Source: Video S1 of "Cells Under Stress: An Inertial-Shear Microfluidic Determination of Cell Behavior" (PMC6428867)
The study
The authors pass single suspended cells through a cross-shaped PDMS microchannel with an extensional flow, and measure cell shape under flow conditions dominated either by fluid inertia or by viscous shear.

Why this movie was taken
It is an example from the inertia-dominant series, in which flow rate was varied. The cells are HL60, a human non-adherent leukemia line, untreated, in low-viscosity medium (about 1 cP) at 200 µL/min. It is high-speed brightfield with no fluorescent marker, in a single panel. The stagnation point of the flow lies at the cross-flow junction. Channels at the junction are 35 µm wide and 25 µm high. The study used 7,500–260,000 frames per second; the rate for this movie is not stated, and there is no printed clock or scale bar in the frames seen.

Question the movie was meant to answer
What happens to the shape and path of an HL60 cell as it passes through the junction at this flow rate?

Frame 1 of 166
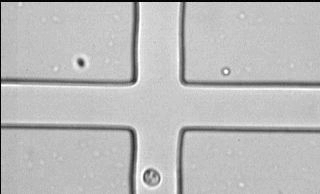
A single HL60 cell has already passed the junction and is being carried away down an outlet arm, nearly round again or never strongly strained. In this device two opposing streams meet and leave sideways, creating a stagnation point at the centre; the cell lies beyond it, in one of the two arms that take fluid away. HL60 cells are human promyelocytic leukemia cells that grow in suspension, so this one has no adhesions to anchor or shape it. In such cells, cortical actomyosin tension under the membrane favours a sphere, while the cortex, the viscous cytoplasm and a stiffer nucleus together resist deformation. At the junction, the oncoming flow should compress a cell along its path and stretch it toward the outlets. In roughly 1 cP medium at 200 µL/min, fluid inertia should dominate over viscous shear. The experiment asks how far an untreated cell deforms, whether it recovers, and which path it takes.

Scaled to the 35 µm channel, the cell is about 13 µm across, typical for HL60, about 1.1 times longer than wide, and clears both side walls. Because its passage is over, this shape is not an unstrained starting shape, and its peak strain is unknown. Its mottled interior is refractive contrast from the nucleus and organelles, which cannot be told apart without a label.

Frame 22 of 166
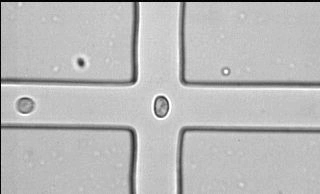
An HL60 cell is now held near the stagnation point, being squeezed along its direction of approach and stretched toward the two outlets. It came in nearly round from one inlet at about 17 µm per frame, braked within three frames and stopped about 4 µm past the centre. Over five frames it goes from about 1.0 to 1.45 to 1.5 times its width, now roughly 12 by 17 µm. Lengthening continues for three frames while the cell barely moves, so its strain depends on residence time as well as flow force; probably the cortex and viscous interior yield gradually while the stiffer nucleus resists.

A different cell, arriving earlier from the opposite inlet slightly off the midline, cut past the corner into an outlet without lingering and stayed nearly round, at most about 1.1. Path through the junction therefore seems to set how much a cell deforms, although two cells may also differ in stiffness.

Another round cell is now approaching from the held cell's inlet.

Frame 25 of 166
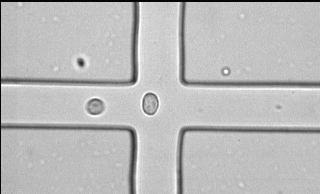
The held HL60 cell is no longer lengthening: it stays at about 1.35 to 1.45 times its width while drifting some 8 µm back toward the inlet it came from. It had stopped just past the junction centre; now it recrosses the centre and meets the next cell, which arrives from that same inlet. Its own momentum cannot explain this reversal, since it moves against its original direction. Unequal inflows could push it back, and so could an inertial swirl about the outlet axis: in simulated cross-slot flow with a vortex, rigid particles entering near the midplane oscillate across the centre (PMC10372015). Flow stress and cell resistance may be near balance, or extension may weaken off-centre; this brief plateau cannot separate them. The cell has also begun a small, quickening drift toward one outlet, the direction in which a stagnation point is unstable.

The incoming cell travels about 18 µm per frame, roughly six times faster, yet stays nearly round, so speed alone does not deform it much; strain appears where the flow diverges.

At the stated flow rate, that speed implies roughly 5 to 10 µs per frame. The response is therefore probably passive, from cortex, cytoplasm and nucleus, too fast for actomyosin remodelling.

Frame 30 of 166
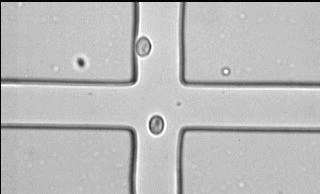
The first HL60 cell has been released from the junction and is starting to round up, while the second takes its place under strain. As the first cell accelerates into an outlet, from about 3 to 13 µm per frame, it stays near 1.4 to 1.5 times its width until it clears the corner, then falls to about 1.3 beside the wall. Shortening as extension fades suggests stored elastic tension, probably cortical, pulling it back; altered tilt or wall shear could contribute.

The second cell brakes from about 18 to 1 µm per frame along the inlet axis and goes from round to about 1.3 times its width, mostly within two frames. Deformation thus begins during braking, supporting strain from the diverging flow rather than from speed. It is now leaving by the opposite outlet.

The two cells touch or nearly touch in projection, then separate without visible adhesion. That encounter, or the second cell's slight offset from the midline, may have biased their exits.

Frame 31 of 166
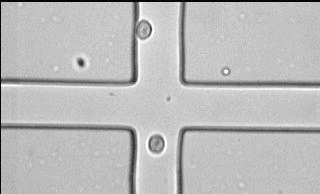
The second HL60 cell is already springing back as the flow sweeps it into its outlet. It moves about 15 µm in this one frame, clearing the corners of the junction, while its length falls from about 1.3 to 1.2 times its width, mainly because the cell widens. Motion blur would lengthen it along its path, so the widening is probably real, though it is only slightly larger than the measurement error. Rounding where extension fades supports passive elastic recoil, probably by the cortex; at 5 to 10 µs per frame, active contraction is implausible.

The first cell still travels about 13 µm per frame beside the wall and stays near 1.3 times its width, with at most a slight further shortening. It was held longer and stretched further than the second, so a viscoelastic cell might recover more slowly. Wall shear could also be keeping it elongated, since the second cell runs near the midline, where shear is lower.

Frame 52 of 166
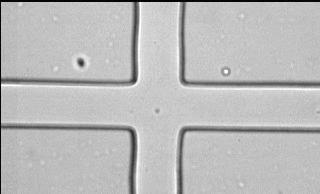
Both HL60 cells have been swept out through opposite outlets, and no new cell enters before this frame. They were gone within four frames, at 13 to 18 µm per frame. The second cell rounded further before leaving, from about 1.3 to 1.1 times its width over three frames, which brings it back to about the ratio it had on approach. The first, held longer and running beside the wall, was still near 1.3 when last measured, so its recovery is seen only in part. Rounding in the second was mostly widening, so passive elastic recoil is likely, but a cell flattened in the junction and then turned about the outlet axis would also look wider. Neither cell left visible fragments stuck at the junction, though brightfield at this resolution cannot rule out small membrane damage.

A particle of about 3 µm, too small for an intact HL60 cell and possibly debris or a cell fragment, is now near the stagnation point. It approached at about 17 to 18 µm per frame, matching the earlier cells from that inlet, then slowed to about 11 as it reached the centre. The inflow therefore seems unchanged between cells, and braking at the centre needs no cell-specific response. The particle is too small to show its own deformation.

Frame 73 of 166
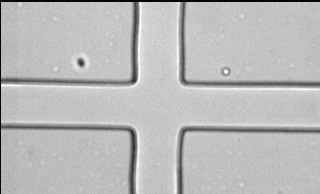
Another HL60 cell has been stretched at the junction, has sprung back almost completely and has left. It approached at about 17 to 18 µm per frame, at times elongated along its path by 1.1 to 1.25, and was round at the junction mouth. Within two frames its long axis stood toward the outlets, and its elongation rose through about 1.15 to a peak near 1.3, roughly 12 by 15 µm, just past the centre. As the flow then accelerated it down an outlet to about 20 µm per frame, it fell to about 1.1 in the next frame and stayed at 1.05 to 1.1 until it left view.

The axis switch fits compression and extension by the diverging flow, and the brief stay was enough for a clear strain, though less than that of the first held cell. Rounding over roughly 10 to 20 µs suggests passive elastic recoil, probably cortical. It is mostly widening, however, so a cell narrowed along the inlet axis and then turned about the outlet axis by swirling flow could look the same.

The small particle overshot the centre by about 8 µm and left by the opposite outlet, so overshooting and outlet choice need no cell-specific behaviour. The junction is now empty, with no visible cell remnant.

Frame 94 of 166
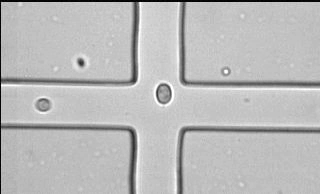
An HL60 cell is being stretched across the junction, reaching about 1.3 times its width during a brief stay, less than the first held cell's 1.5. It arrives nearly round, about 13 to 14 µm across, at about 17 µm per frame. At the junction mouth, about 12 µm before the centre, it is already about 1.1 times longer toward the outlets. Within three more frames it reaches about 1.3, roughly 12 by 16 µm, as its motion along the inlet axis stops about 4 µm past the centre and it starts outward at about 6 µm per frame.

At 5 to 10 µs per frame, this strain builds in roughly 15 to 30 µs. Its rise closely follows that of the first held cell over the same number of frames after the mouth; the held cell then stayed and went on lengthening. Residence time therefore probably sets much of the difference in peak, although stiffness and depth may contribute.

A small particle near the wall travelled at only about 12 µm per frame and cut the corner into the opposite outlet, consistent with slower, sheared flow there. A smaller HL60 cell follows, nearly round.

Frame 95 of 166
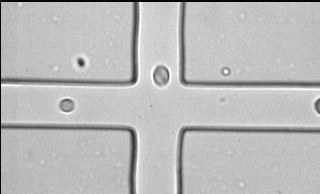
The flow has just expelled the stretched HL60 cell from the junction into an outlet, and its recoil has not measurably begun. It jumps about 14 µm in this frame, yet stays near 16 µm long and 12 µm wide, so its elongation holds at about 1.3. Motion blur along its path could hide a slight shortening. The strain outlasts the stay at the centre, as expected of a viscoelastic cortex and cytoplasm, though remaining extension could also sustain it.

The cell also moves back about 2 µm along the inlet axis after overshooting, consistent with the opposing stream or a swirl turning it back.

The smaller follower, about 11 µm across, advances about 18 µm and stays nearly round, again showing that speed alone does not deform cells much. A small particle in the opposite inlet moves equally fast, suggesting near-balanced inflows. Another cell is entering behind that particle, so the two cells may meet near the centre.

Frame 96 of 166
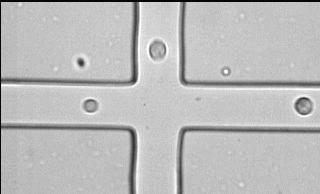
The stretched HL60 cell is now starting to recoil as the flow sweeps it down the outlet. It travels about 20 µm, faster than in the previous frame, while widening from about 12.5 to 13 µm with little loss of length, so its elongation falls from roughly 1.3 to 1.2. The change is small, and motion blur along its path would work against it. Recoil at 5 to 10 µs per frame fits passive elastic recovery, probably mainly by the cortex, with viscous cytoplasm delaying it; because width changes and length hardly does, a slight turn about the outlet axis is an alternative. The cell also moves about 3 µm back along the inlet axis, close to the outlet midline, where lower wall shear should allow rounding.

The smaller follower stays nearly round at about 18 µm per frame. The opposing cell, about 14 µm across and also round, lies twice as far from the centre. They will probably meet there only if the follower lingers.

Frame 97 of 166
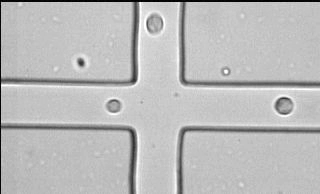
The stretched HL60 cell has stopped rounding measurably while the flow carries it another 20 µm down the outlet, leaving it about 13 by 16 µm, still near 1.2 times longer than wide. The two incoming cells look nearly round at 15 to 18 µm per frame, so motion blur probably adds little and the residual elongation is probably real. Fast partial recoil followed by a slower remainder would fit an elastic cortex damped by viscous cytoplasm. However, the cell has drifted to about 3 µm off the outlet midline, where shear could help sustain its shape, and one interval is short.

The smaller follower is still unstrained about 16 µm before the junction mouth. The larger opposing cell advances more slowly, about 15 against 18 µm. Its size need not explain this: an earlier cell of about 13 µm moved equally slowly in the same inlet, and cells of 13 to 14 µm reached 17 to 18 µm per frame in the other. Cells in the two inlets may travel at different depths. Near the centre, one tiny particle barely moves while others are diverted toward opposite outlets, marking the diverging flow that the follower is about to enter.

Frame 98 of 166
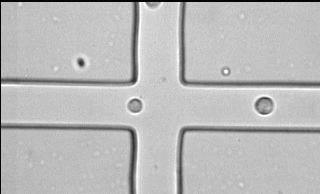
The smaller HL60 follower has reached the junction mouth still unstrained and only beginning to brake. It advances about 16 µm, against 18 µm before, and stays round at about 11 µm across, with its centre some 18 µm from the junction centre. The previous cell was already about 1.15 times longer toward the outlets at 13 µm, so strain probably builds over a short distance inside the mouth. A smaller cell spans less of the velocity gradient and may be strained less, but this frame cannot test that.

The opposing larger cell holds about 15 µm per frame and also stays round. It is still about 80 µm from the centre, so a meeting requires the follower to linger for several frames.

The stretched cell is leaving the view after another 20 µm or so; its full recovery remains unseen. One small particle has turned from the inlet axis into that outlet while another speeds down the opposite one, confirming that the flow diverges just ahead of the follower.

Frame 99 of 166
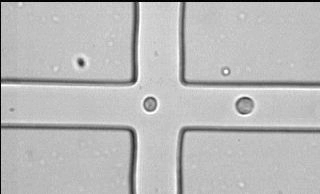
The smaller HL60 cell has entered the junction and is only beginning to yield as it brakes. Its step falls from about 16 to 12 µm, and it goes from round to about 1.1 times longer toward the outlets, near 10.5 by 11.5 µm. That change is within measurement error, although its direction is the one expected from compression along the path and extension toward the outlets. The cell may also be widening in depth, which this view cannot show.

It is now about 6 µm from the centre, against 17 µm one frame ago. The previous cell was at about 1.1 to 1.15 when still 12 µm out and near 1.2 by the centre, so this smaller one is, if anything, yielding slightly later. A smaller cell spans less of the velocity gradient, but stiffness or depth could also explain the lag, and its peak is still to come. It has also shifted about 1 µm toward the outlet taken by the stretched cell, a possible early exit bias.

The larger opposing cell stays round at about 15 µm per frame, still nearly 70 µm from the centre.

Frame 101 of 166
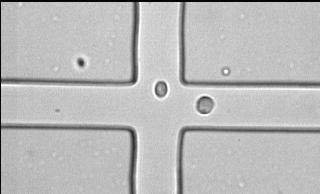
The smaller HL60 cell is being both narrowed and drawn out as it leaves the centre for an outlet. Over two frames it goes from about 11.5 to 12.5 µm long and from about 10.5 to 9.5 µm wide, taking its elongation from roughly 1.1 through 1.25 to 1.3. Most of this came in the first of those frames, close to the stagnation point, so its main yielding took roughly 5 to 10 µs. Motion blur now acts along its length, but it cannot explain the narrowing. This again fits passive yielding of the cortex and cytoplasm, and being smaller has not spared the cell.

Its advance along the inlet axis falls from 12 to 7 and then about 1 to 2 µm per frame, while its outlet-ward step grows from 1 to 3 and then 8 µm. The earlier small shift did foretell its exit. It passes the centreline by about 2 µm, less than earlier cells from this inlet, plausibly because a smaller cell has less momentum, though its early sideways escape could also explain this.

The larger cell remains round at about 15 µm per frame, now about 35 µm from the centre, so a meeting there is unlikely.

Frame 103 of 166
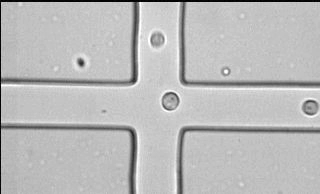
The smaller HL60 cell is springing back almost completely as the flow carries it down the outlet. Its steps grow from about 8 to 17 and then 21 µm, while it widens from about 9.5 to 11 µm and shortens by about 1 µm, taking its elongation from roughly 1.3 to 1.1. Motion blur would lengthen it, so this recovery is probably real; it matches that of the cell that crossed about forty frames earlier, which also stayed only briefly. Over roughly 10 to 20 µs it fits passive elastic recoil, probably cortical, although a turn about the outlet axis could add to the apparent widening. The last stretched cell kept about 1.2 after a similar peak, perhaps because it is more viscous.

The larger cell brakes from about 15 to 11 µm per frame, now some 9 to 10 µm from the centre and slipping toward the same outlet. It is only about 1.05 to 1.1 times longer toward the outlets, much as the smaller cell was on first entering, so the two cannot yet be told apart. Another nearly round cell enters behind it.

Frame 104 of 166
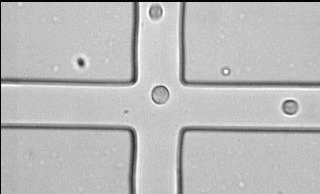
The larger HL60 cell is crossing the centre of the junction with almost no further strain, so it resists this flow more than its two predecessors did. It measures about 14 by 15 µm, still only 1.05 to 1.1 times longer toward the outlets, a change within measurement error. Its inlet-axis step falls from about 11 to 8 µm while it moves some 5 µm outward, leaving it within about 1 µm of the outlet midline. The smaller cell had reached roughly 1.2 to 1.3 by comparable positions. A stiffer cortex or a large, stiff nucleus could explain this, but so could early escape along an off-centre path, widening in depth, or a delayed peak still to come.

The smaller cell keeps about 1.1 while moving another 22 µm and nearing the edge of view, so its fast recoil has slowed or finished. The next cell, about 12 µm across, stays round at 16 µm per frame, still some 100 µm from the centre.

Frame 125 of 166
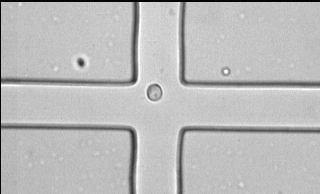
The HL60 cells keep gaining strain after they leave the inlet axis, as the flow carries them across to the far side of the outlet. The larger cell deforms late: about 10 µm past the outlet midline, beside the far wall, it reaches only about 1.15, then returns toward 1.1. The next cell, about 12 µm across, is round at the junction mouth and about 1.1 at the centre, then climbs steadily through 1.2 and 1.3 to about 1.45 over five frames. It is already near 1.3 just as it comes alongside the wall, so wall contact did not start the stretch. It narrows from about 12 to 9 or 10 µm while lengthening by only about 1 µm, and ends slightly tilted. Prolonged extension on this curved path fits the build-up, with wall shear probably helping to hold it; the wall's optical halo could hide a little of the cell's width. Both cells come from the same inlet and cross to the same wall, through momentum, unequal inflows or inertial swirl.

An irregular dark body, probably debris or a dead cell, then passes; its changing outline suggests tumbling. It stays near the outlet midline.

Another cell, round on approach at about 15 µm per frame, is now about 1.1 times longer toward the same outlet, just past the centreline.

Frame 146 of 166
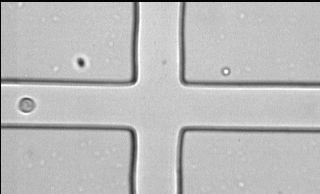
The last HL60 cell has left after stretching further on its way to the far wall, and the next is approaching unstrained. The departing cell moves about 14 µm per frame, drifts some 7 µm farther past the outlet midline and reaches the far wall two frames later. Its elongation climbs from about 1.1 through 1.2 to about 1.3, mainly by narrowing from about 12 to 10 µm, and it is slightly tilted there. It repeats the late rise of the previous cell of the same size, though less strongly, while the larger cell on the same path reached only 1.15. Late strain on this route is therefore a repeated behaviour, whose amount differs between cells, perhaps with stiffness; shear near the wall may help sustain it.

Two small particles, too small for cells, then enter beside a wall in the other inlet yet end about 4 to 6 µm past the outlet midline. Their own momentum should be small, so the flow itself probably crosses the midline, through unequal inflows or inertial swirl, as known in other cross-slots (PMC10372015).

The new cell, about 12 µm across and nearly round, lies near its inlet midline some 100 µm from the centre, which favours a close pass by the stagnation point.

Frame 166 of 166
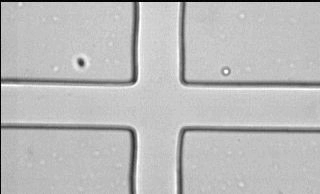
The last two HL60 cells show how path and cell differences shape strain, and the junction ends empty with no visible cell remnant. The midline cell passes close to the stagnation point, as predicted. It arrives at about 17 µm per frame, slows to less than 2 µm per frame as it reaches about 1.3 times longer toward the outlets, and leaves at a peak near 1.35. It eases only to about 1.3 before it goes out of view.

It overshoots the centre by about 3 µm, then is pushed back to about 10 µm on its entry side of the outlet midline, repeating the reversal of the first held cell. Inertial swirl about the outlet axis, unequal inflows acting after an initial overshoot, or both could do this.

A larger round cell, about 17 µm across and possibly near division, enters 5 µm off midline and takes the outlet on that side. Followed frame by frame, it never exceeds about 1.1 there, so no peak was hidden; early escape from the inlet axis or stiffness could explain this. It still approaches at about 17 µm per frame, like every cell from its inlet from 11 µm across upward, while cells from the other inlet all moved at about 15. Inlet or depth, not size, therefore seems to set approach speed.

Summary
Opposing inflows carry suspended HL60 cells into the junction, where the diverging flow compresses each cell along its approach and stretches it toward the outlets. Approaching cells are mostly near-round, at about 15 µm per frame from one inlet and 17–18 from the other whatever their size, so speed alone does not deform them much. The first held cell reaches about 1.5 times its width by frame 22, plateaus, drifts back toward its own inlet by frame 25 and partly rounds by frame 30. A cell crossing between frames 62 and 68 peaks near 1.3 and rounds to about 1.1. Another reaches 1.3 at frame 94 and falls to 1.2 by frames 96–97. A smaller cell stretches to 1.3 at frame 101 and recovers to 1.1 by frame 103, while a larger one yields little and late (frames 103–109). Two more keep stretching as they cross to the outlet wall, to about 1.45 (frames 110–116) and 1.3 (frames 125–129). The junction ends empty at frame 166. No frame rate is given; at an estimated 5–10 µs per frame, the movie spans only about 0.8–1.7 ms. The response is therefore probably passive, with elastic cortex, viscous cytoplasm and stiffer nucleus sharing the load, although no label separates them.

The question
The movie answers this largely for one flow rate. HL60 cells brake in the junction, elongate toward the outlets by about 1.1 to 1.5 times their width, then leave by either outlet, several while rounding. Frames 17–32, 62–68 and 94–104 show this best. The longest-held cell stretched most, whereas one that cut the corner stayed nearly round (by frame 14). A brief stay still gives about 1.3 (frames 64 and 94), and the rise follows the held cell's over the same few frames, so time in the diverging flow matters. It is not the whole explanation, because the larger cells strain little. Three cells return to about 1.1, close to their approach shape (frames 32, 67 and 103); others leave view still elongated. Depth is unseen, and one flow rate cannot show flow dependence.

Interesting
First, strain varies widely and does not rise with size: a 14–15 µm cell yielded less at the centre than an 11 µm cell (frames 99–105), and a 17 µm cell reached only about 1.1 (frames 160–164). This could reflect cell-cycle stage, nuclear size or early escape from the inlet axis; moderately sure of the difference, unsure of the cause. Measure DNA content with a live dye and compare many cells on matched paths.

Second, recoil differs between cells: one stalls near 1.2 (frames 96–97), while two recover to 1.1 within about 10–20 µs (frames 65–67 and 101–103). HL60 relaxation in slow, viscous flow was measured at about 3.5 ms (PMC7039955), so this rounding is far faster. A fast elastic cortex with a slower viscous interior could explain it. Because cells mostly widen rather than shorten, a flattened cell turned about the outlet axis by inertial swirl could also look rounder. Confidence is low to moderate. Film two views with a longer outlet and compare latrunculin, blebbistatin and control cells.

Third, cells swing across the outlet axis: some overshoot and return toward their own inlet (frames 21–25 and 153–158), and two lengthen until they reach the outlet wall (frames 110–116 and 125–128). In simulations of a vortical cross-slot flow, rigid particles near the midplane oscillate in this way (PMC10372015). Swirl or unequal inflows may therefore prolong extension, with wall shear adding to it; confidence in the late rise is moderate, in its cause low. Track beads at known depths alongside cells with a stained nucleus.

